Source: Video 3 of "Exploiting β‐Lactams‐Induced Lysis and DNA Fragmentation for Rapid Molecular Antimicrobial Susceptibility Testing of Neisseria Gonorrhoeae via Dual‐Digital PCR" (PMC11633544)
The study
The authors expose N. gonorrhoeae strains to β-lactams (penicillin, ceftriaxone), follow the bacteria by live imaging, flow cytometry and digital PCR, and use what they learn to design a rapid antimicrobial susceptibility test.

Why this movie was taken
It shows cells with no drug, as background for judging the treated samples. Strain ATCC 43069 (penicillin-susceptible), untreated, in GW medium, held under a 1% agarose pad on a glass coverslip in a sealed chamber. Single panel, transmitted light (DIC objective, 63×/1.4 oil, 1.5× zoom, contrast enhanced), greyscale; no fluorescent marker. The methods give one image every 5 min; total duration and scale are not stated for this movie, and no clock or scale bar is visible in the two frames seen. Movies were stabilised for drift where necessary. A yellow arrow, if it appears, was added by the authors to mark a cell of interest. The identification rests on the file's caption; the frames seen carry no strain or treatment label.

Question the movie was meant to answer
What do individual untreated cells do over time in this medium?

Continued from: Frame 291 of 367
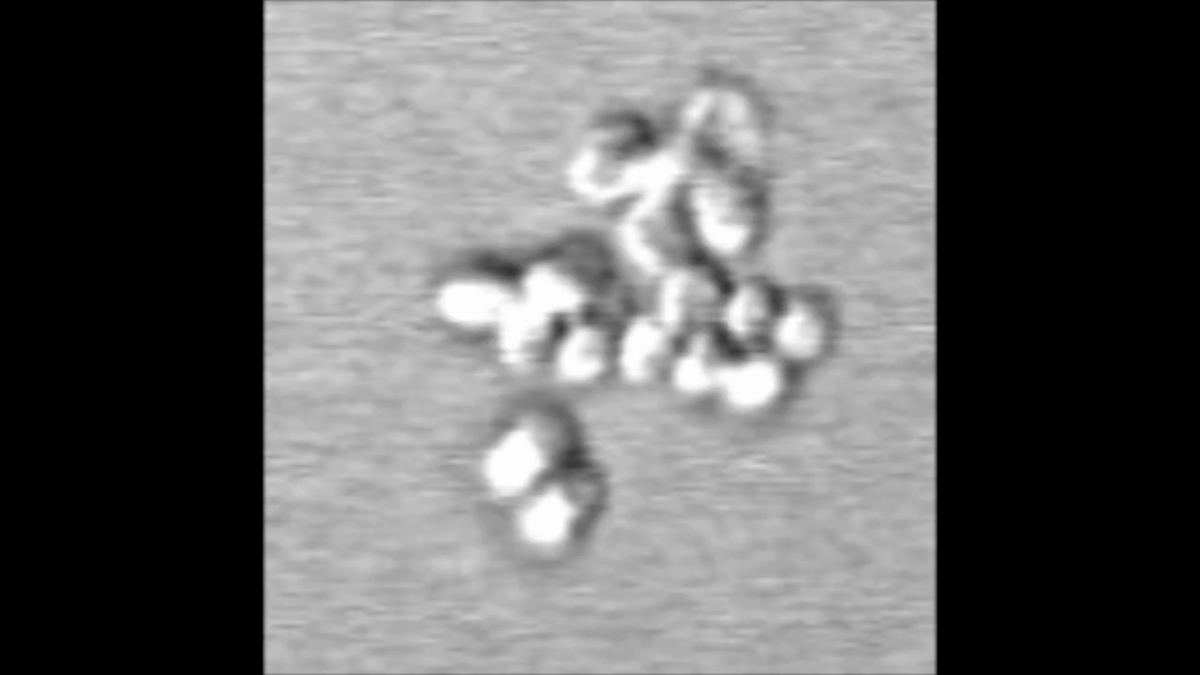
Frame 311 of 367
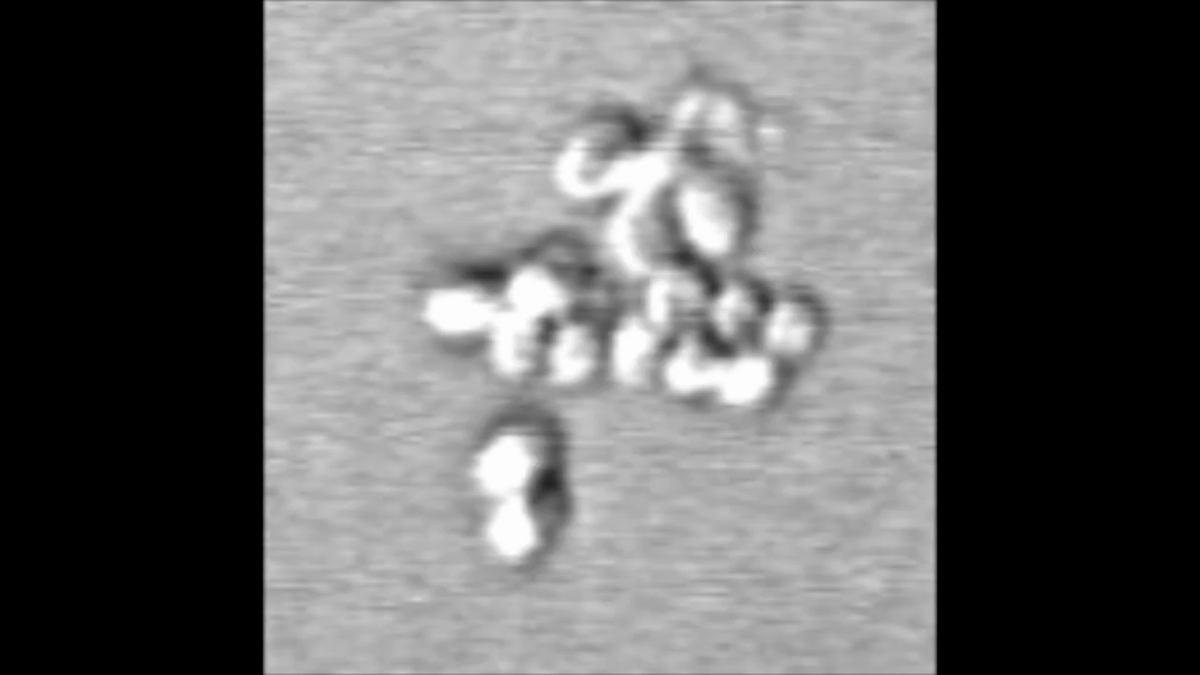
The gonococci are holding their contents, and the lower pair is still flexible at its junction rather than visibly splitting further. Its second daughter swings about 25 degrees over the two steps, from oblique toward end-to-end, the larger part in the second, and the two meet at a narrow waist. A partly cut septum would allow this pivot. Their pale, rimmed flanks shrink to a dark margin as they turn, so those flanks depended largely on orientation and are weak evidence for loosened walls or hidden sisters.

Beside the emptied sac, the lower daughter's second body becomes a smooth oval again, while its partner and the upper daughter's open lobe stay grey inside. The sac persists with patchy contents, and a small particle appears just outside it. This could be an envelope fragment or shed membrane, but its release is not seen.

The right-hand group's two dense lobes look more broadly bridged, so septation there has not visibly advanced. The bodies in the larger groups barely change place or size, so expansion appears to be slowing about two and a half hours in. No second lysis is visible.

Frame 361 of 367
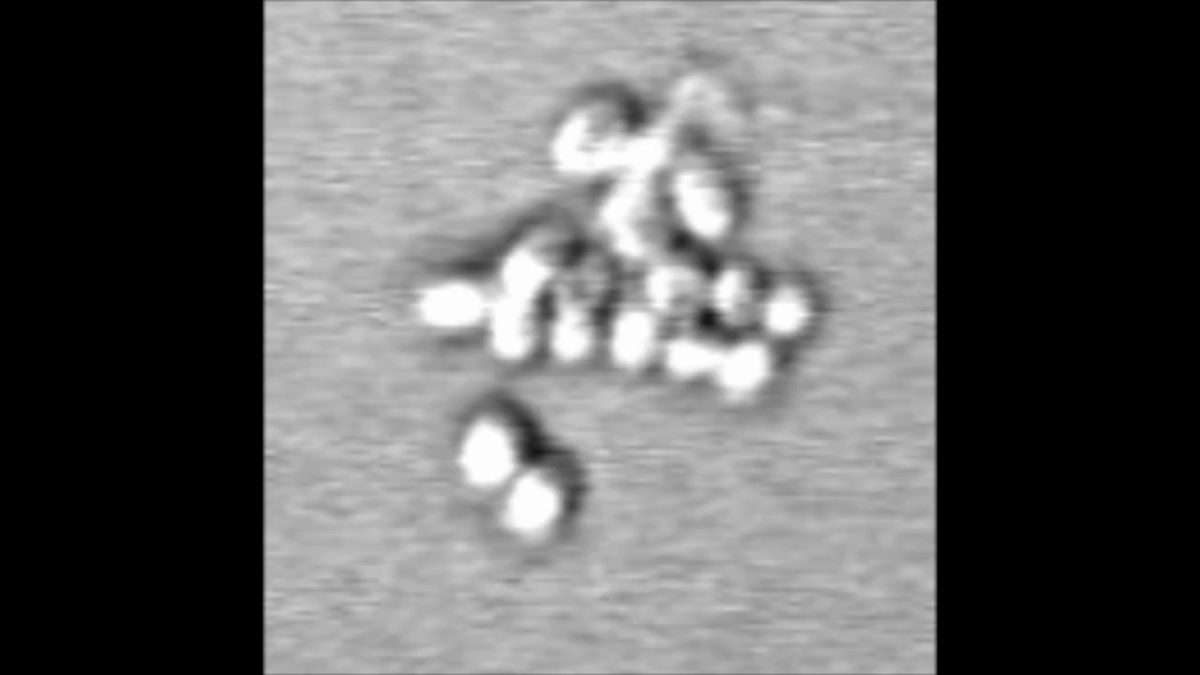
The gonococci have nearly stopped expanding. The area they cover stays within about 3% over these 25 minutes, after rising by about a third in the preceding 40, and almost every body in the large groups keeps its place and shape. Nutrient or oxygen limits under the agarose, or entry into stationary phase, could explain this; growth out of the focal plane cannot be excluded.

The lower pair is still hinged at its junction. Its second daughter swings from end-to-end to oblique over the first two steps and then drifts only slightly. The centres barely move apart, so the sharper cleft fits a pivot on a narrow septal remnant better than full separation. Both daughters remain dense, yet this pair still shows only two clear bodies, so division there has lagged or further compartments are hidden.

The right-hand group and the tetrad's group each hold more distinct bodies than the pairs they began as, with two pale rings in the latter that may be cells at another depth. The emptied sac and the nearby particle persist until both fade in the last step, as focus has made the sac do before. Near the movie's end, the arrowed cell remains the only clear lysis, so autolysis here looks sporadic, with most envelopes still holding their contents.

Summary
Gonococci grow by building a peptidoglycan wall, dividing it with a septum and cutting that septum so daughters part; from other work, the same kind of cutting can kill a cell when it outpaces synthesis. The movie opens with four pairs and one larger cell, and shows evenly spaced exposures over about 3 hours. By frame 101, two pairs are loosening at their junctions and the larger cell has lengthened. That cell, later arrowed, looks lobed (frame 111), loses its dense lobes (121), rounds up into a smooth, rimmed sphere by frame 131, about 60 minutes in, and empties in one step by frame 161, at about 75 minutes, leaving a faint sac. Meanwhile the cleft pair becomes a tetrad (by 141) and then a larger cluster, the right-hand pair becomes about six bodies, and the daughters beside the sac each divide. The eight surviving bodies become roughly sixteen to eighteen, and the area they cover about doubles, consistent with about one doubling. From about frame 301 the covered area hardly changes. Most greying and pale bodies along the way reversed or resolved into new cells, so tilt, focus and division explain them better than failing envelopes.

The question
The movie answers it partly. Untreated cells have more than one fate: most keep their envelopes, grow and divide, then slow (compare frames 1, 191, 281 and 361), while one rounds up and lyses without drug (frames 111 to 171). So lysis alone cannot be taken as proof of β-lactam action. In the authors' movie of penicillin-susceptible cells in penicillin, a dense pair also turns into faint ghosts in one step, but without first rounding up, and growth is not apparent. The sequence for the arrowed cell is clear. Its enzymatic cause is inferred, since no wall or enzyme is labelled. One lysis in so few cells gives no reliable rate, and overlapping bodies and focus changes prevent firm counts.

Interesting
First, the lysis happens while neighbours are still growing and dividing, and none follows when expansion levels off. Other work ties gonococcal autolysis to stationary phase, through peptidoglycan remodelling, then autolysis peptides and membrane rupture that leaves ghosts (PMC11798529). The rounding about 15 minutes beforehand suggests that this cell's wall failed first, perhaps during a faulty division, since it had lengthened and become lobed. Confidence is moderate for wall failure, low for the cause. A fluorescent D-amino acid with propidium iodide, in wild type and ltgA or nap mutants, would test it.

Second, expansion levels off near 150 minutes. The resistant strain's movie, in penicillin, also levels off late, after covering nearly four times its starting area, so a limit of the sealed pad is plausible. Confidence is moderate for the plateau, low for its cause; fresh medium flowed under the agarose would distinguish depletion from other causes. The lower pair still shows two bodies at the end, about twice their starting area, so it may be growing with delayed septation or hiding compartments.

Third, the emptied sac persists from frame 161 to near the end, about 95 minutes, as the ghosts in the penicillin movie also persist. I am fairly confident of persistence, less of composition; outer membrane or wall remnants are likely. A membrane dye would show what remains. Such sacs might matter to assays that count particles or DNA.

